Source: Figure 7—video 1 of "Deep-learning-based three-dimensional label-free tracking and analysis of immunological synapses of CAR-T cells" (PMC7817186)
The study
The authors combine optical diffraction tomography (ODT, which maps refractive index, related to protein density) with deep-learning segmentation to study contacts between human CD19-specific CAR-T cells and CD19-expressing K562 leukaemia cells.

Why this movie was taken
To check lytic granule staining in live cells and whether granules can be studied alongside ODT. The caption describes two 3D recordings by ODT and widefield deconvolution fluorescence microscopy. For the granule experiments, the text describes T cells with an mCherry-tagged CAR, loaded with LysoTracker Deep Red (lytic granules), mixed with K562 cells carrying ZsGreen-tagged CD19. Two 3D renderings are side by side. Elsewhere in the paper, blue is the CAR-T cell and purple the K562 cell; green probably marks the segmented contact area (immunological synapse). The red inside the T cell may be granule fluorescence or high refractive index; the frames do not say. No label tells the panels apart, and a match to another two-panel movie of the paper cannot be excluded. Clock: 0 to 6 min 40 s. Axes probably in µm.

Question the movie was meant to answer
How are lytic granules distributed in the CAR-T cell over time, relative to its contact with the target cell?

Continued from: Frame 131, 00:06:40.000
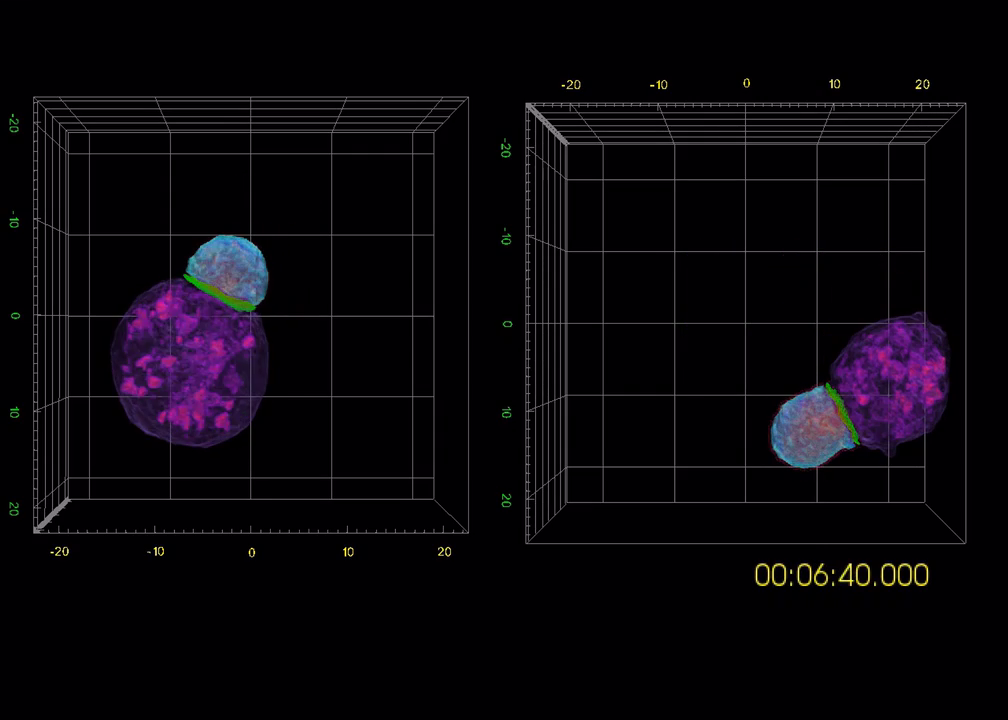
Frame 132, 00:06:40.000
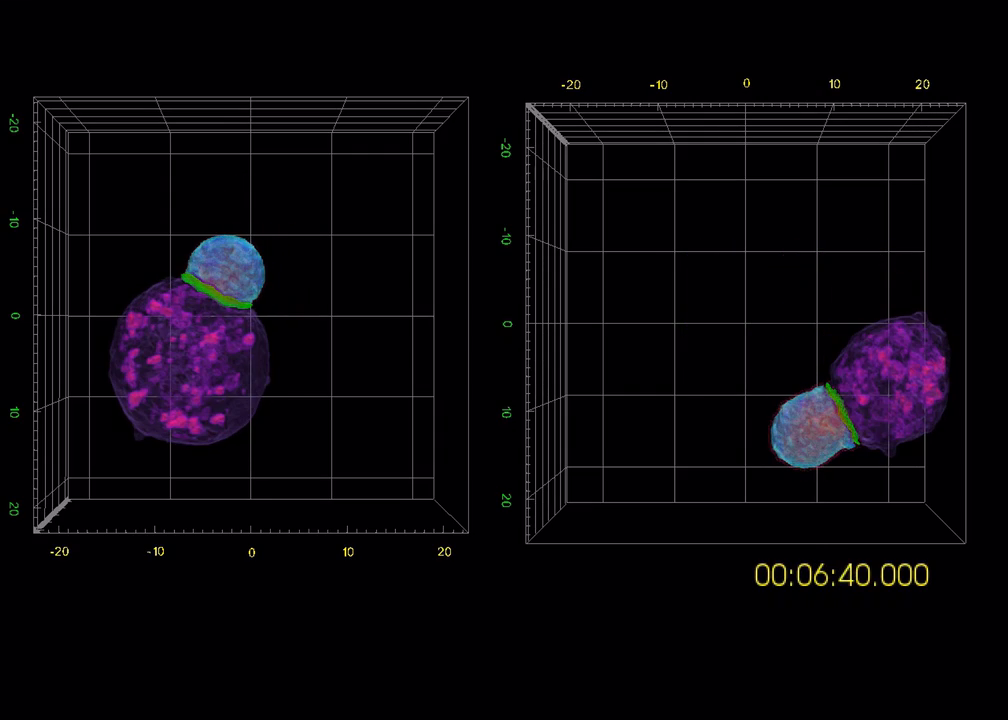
The first CAR-T cell maintains its synapse in the last time point of its recording. The contact remains about 9 µm wide, and the T cell becomes slightly narrower and rounder, consistent with a stable conjugate under mild cortical tension. Its internal signal weakens to a faint patch a few micrometres from the contact, within its earlier fluctuation. If this is LysoTracker, the change shows neither further polarisation nor release.

Inside the first K562 cell, the dense patches are rearranged although the outline barely moves. They have rearranged by about as much at every earlier step, so this is ordinary movement of the cell's contents, or slow rolling, rather than a response to attack. A projection about 1 µm across appears on the flank away from the synapse; similar small bumps came and went on this cell earlier, so it is not evidence of lytic blebbing.

The second pair and the clock are both frozen, so the second recording has probably ended and the elapsed time here is unknown.

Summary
A CAR-T cell kills by contact: its CAR binds CD19, actin spreads an immunological synapse over the target, and lytic granules are then, in cytotoxic T cells generally, drawn to that contact for local release. Both T cells begin elongated, one unengaged and one with a contact about 3 µm wide. The first engages between its first two time points. By 0:20 the second synapse is about 8 µm wide, and the first reaches 7-8 µm one step after engaging. From 0:20 to 1:40 the second target swings around a T-cell rear that stays in place, without detaching. Both T cells then lose their lobes and round up by 2:40, probably through cortical contraction. From 3:00 to 4:40 the second contact seems to change shape, largely through doubtful segmentation, and then both hold at about 8-9.5 µm. The second cell's internal signal lies rearward until about 3:00 and in the synapse half from 3:40; the first cell's is near its contact from the step after engagement. The clock follows only the second pair, so the first pair's timing is unknown. Neither target visibly dies.

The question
The movie answers partly. The signal is probably LysoTracker: CAR-T cells in the paper's other synapse movies, whose captions mention no granule dye, lack it, and in both cells here it fades strongly while the targets' patches keep their brightness. Those patches also appear in the other movies and are probably dense material. An internal pool of the tagged CAR is not excluded.

On that reading, the second cell's granules start at the rear (0:00), about 7 µm from the contact. They stay there after the synapse spreads (1:00, 2:40), cross the cell mainly between 2:40 and 4:00 while the T-cell outline hardly moves, and remain 2-3.5 µm from the contact to 6:40. Polarisation thus follows spreading by about three minutes. The first cell differs: its signal begins on the target-facing side, lies about 5 µm from the contact on engagement and 2-2.5 µm from it over the next three steps. It then fades too much to show whether it stays. Rotation of either cell could mimic transport, and no individual granules, docking or release can be seen.

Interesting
1. The second T cell's signal stays rearward after its synapse has spread and its uropod-like knob has gone, and moves forward only after 2:40. In mouse cytotoxic T cells the centrosome leaves the uropod within the first minute and reaches the synapse with the granules at about 6 min (PMC4448150), so a delay after spreading is expected. Confidence is moderate that the signal moves and low that it is transported. Labelling granules, centrosome and nucleus together would separate transport from rotation, and dynein inhibition or microtubule depolymerisation would test the mechanism.

2. The two T cells begin with their signal on opposite sides, and the one already facing its target brings it near the synapse within a step or two. Granule position before contact may set the delay to polarisation. With two cells and an untimed first pair, confidence is low. Timing many conjugates sorted by starting granule position, with a dye that bleaches less, would test it.

3. The second target swings about 15 µm between 0:20 and 1:40 while its T cell's rear stays put. The movement is clear, but whether T-cell force or fluid flow drives it is not. Tracking free beads nearby would reveal flow; traction-force imaging and acute myosin II inhibition would test contractility.

